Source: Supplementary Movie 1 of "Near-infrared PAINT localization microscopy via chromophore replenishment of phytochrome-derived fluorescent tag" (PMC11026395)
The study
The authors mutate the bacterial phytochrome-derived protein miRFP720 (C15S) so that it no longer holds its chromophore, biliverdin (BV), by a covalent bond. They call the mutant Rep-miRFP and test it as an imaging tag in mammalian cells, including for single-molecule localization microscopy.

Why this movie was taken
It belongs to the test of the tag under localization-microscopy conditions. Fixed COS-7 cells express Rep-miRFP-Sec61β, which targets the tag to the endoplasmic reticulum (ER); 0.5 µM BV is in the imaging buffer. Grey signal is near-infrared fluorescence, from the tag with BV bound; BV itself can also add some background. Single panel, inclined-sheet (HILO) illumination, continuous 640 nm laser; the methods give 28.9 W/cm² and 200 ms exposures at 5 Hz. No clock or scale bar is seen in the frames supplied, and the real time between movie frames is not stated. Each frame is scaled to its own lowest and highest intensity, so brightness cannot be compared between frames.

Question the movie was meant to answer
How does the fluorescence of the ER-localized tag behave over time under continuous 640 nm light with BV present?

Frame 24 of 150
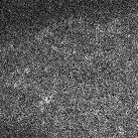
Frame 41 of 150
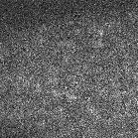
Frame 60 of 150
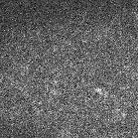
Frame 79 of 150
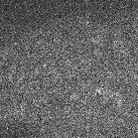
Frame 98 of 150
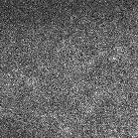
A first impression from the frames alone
Late emitters keep sampling the original ER map. Seen: about 80% of later foci lie on ER outlined in frame 1, which covers about 30% of the cell; shifted positions give about 31%. The share does not fall late. Inference: most late emitters are bound to ER membrane and do not come from freely dissolved BV. This is what repeated loading of immobile empty Rep-miRFP pockets predicts. BV sticking to ER lipid or protein, or dark-state return of the tags, would give the same map.

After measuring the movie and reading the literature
Late single-molecule flashes still trace the tagged ER
In one cell, 107 of 139 flashes seen after the bulk glow has faded fall on the tagged endoplasmic reticulum outlined in the first frame, as the tag was built to do and as the paper's own super-resolution ER image shows.

This movie cannot say why each flash occurs: it has no biliverdin-free, untransfected or covalent-tag condition. It can say where flashes occur, and there the first reader was right.

After the tagged endoplasmic reticulum fades, I found 139 in-cell events in frames 20-150. Of these, 107 (77%, 95% CI 69-84%) lie on a frame-1 ER mask covering 30% of the cell. Moving events only 5-8 px drops this to 38%, never above 53%, so the match is local. Inverted and shuffled movies give no detections at this threshold, and injected spots show that the detector slightly favours off-ER positions. The brightest frame-1 fifth holds 87 events, the dimmest 5. The share stays between 70% and 84% across time blocks, without drift. It does depend on threshold: 53% of foci at 3.5 SD, 69% at 6 SD.

Most late emitters in this cell are therefore ER-associated, not free biliverdin. That they are tags reloaded with fresh biliverdin is inference. It rests on the paper's other data: recovery linear in biliverdin with a small intercept, tagged fixed cells dark until biliverdin is added, counts stable for 60 min in four fields, and exhaustion in poorly supplied live cells. An untransfected neighbour shows rods and haze, not ER, but only as one bulk image. In a joint fit, flashes follow the frame-1 tag map and not the fine late static pattern, although the smooth late signal also contributes.

Against this reading: residual bulk ER persists (correlation with frame 1 of 0.38 at the end), so slow-bleaching or dark-state tags remain possible. Repeat visits to one spot are at chance, 16 pairs against 17, so repeated loading of single pockets is not seen. The 32 off-mask events could be tag-free biliverdin, but they sit on brighter-than-average frame-1 pixels, as dim ER would give.

The overlap could not be tested in either other movie.

This is the paper's own result. Fig. 3a is this movie, Fig. 3b-c an ER image rebuilt from such emitters, Fig. 3h their persistence and Fig. 3l the mechanism. The nearest other paper, PMC6959352, showed the same principle with UnaG-Sec61beta in fixed Cos7 cells. Only the overlap percentage is new. The useful next step is the authors' single-emitter recording in untransfected fixed cells with the same biliverdin.

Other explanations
1. BV sticking to ER without the tag (about 5% as main source). For: untransfected cells take up BV fluorescence. Against: the one untransfected COS-7 cell beside two tagged cells in Supplementary Fig. 6a shows rods and haze, no visible ER network (bulk image only). In a joint fit, events follow frame 1 (coefficient 0.84, 95% 0.71-1.00), not the fine static late map (-0.09, -0.27 to 0.10); that map adds nothing once frame 1 is removed (AUC 0.50). Limit: the late map still contains residual ER, and the smooth late map does add (0.45, 0.24-0.69), through illumination, cell thickness or a BV component. 
2. Dark-state return, or tags not yet bleached (about 15% as main source). For: identical map, residual bulk ER persists, no BV-free control at the single-emitter level. Against: small BV-independent intercept, 60 min of sustained counts, live-cell exhaustion. 
3. Noise, detector or display artefact (<2%). Against: zero inverted and shuffled detections, conservative injection test. 
4. Free BV in solution: would not follow the ER; not the main source, possible in part of the 32 off-mask events.

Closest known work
PMC11026395 (source, opened): nearest; same tag, target, dose and conclusion. Left as new: only the overlap number. 
PMC6959352 (passages opened): nearest other paper; UnaG-Sec61beta in fixed Cos7, fresh bilirubin rebinds after bleaching, external bilirubin raises switching events, ER super-resolution images. Different protein, ligand and colour; bilirubin background is low. 
PMC8093618 (passages opened): eUnaG-Sec61beta in Cos-7, reversible switching, negligible non-specific background stated. 
PMC5615068 (abstract in search only, not opened): chromophore renewal in Y-FAST.

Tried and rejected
Movie 3 as a replicate: 894 positive and 4 inverted detections, but 183 fall off the cell and there is no ER reference. Repeat firing: no excess. First injection test (13 of 524 recovered) had too little power; repeated at higher amplitudes, with recall 31-99%. The AUC comparison of frame 1 with the static late map (0.80 against 0.65) was not independent because the maps correlate (0.44); replaced by a joint fit. On-ER and off-ER events do not differ in amplitude (p = 0.41), so amplitude cannot separate two kinds of emitter.

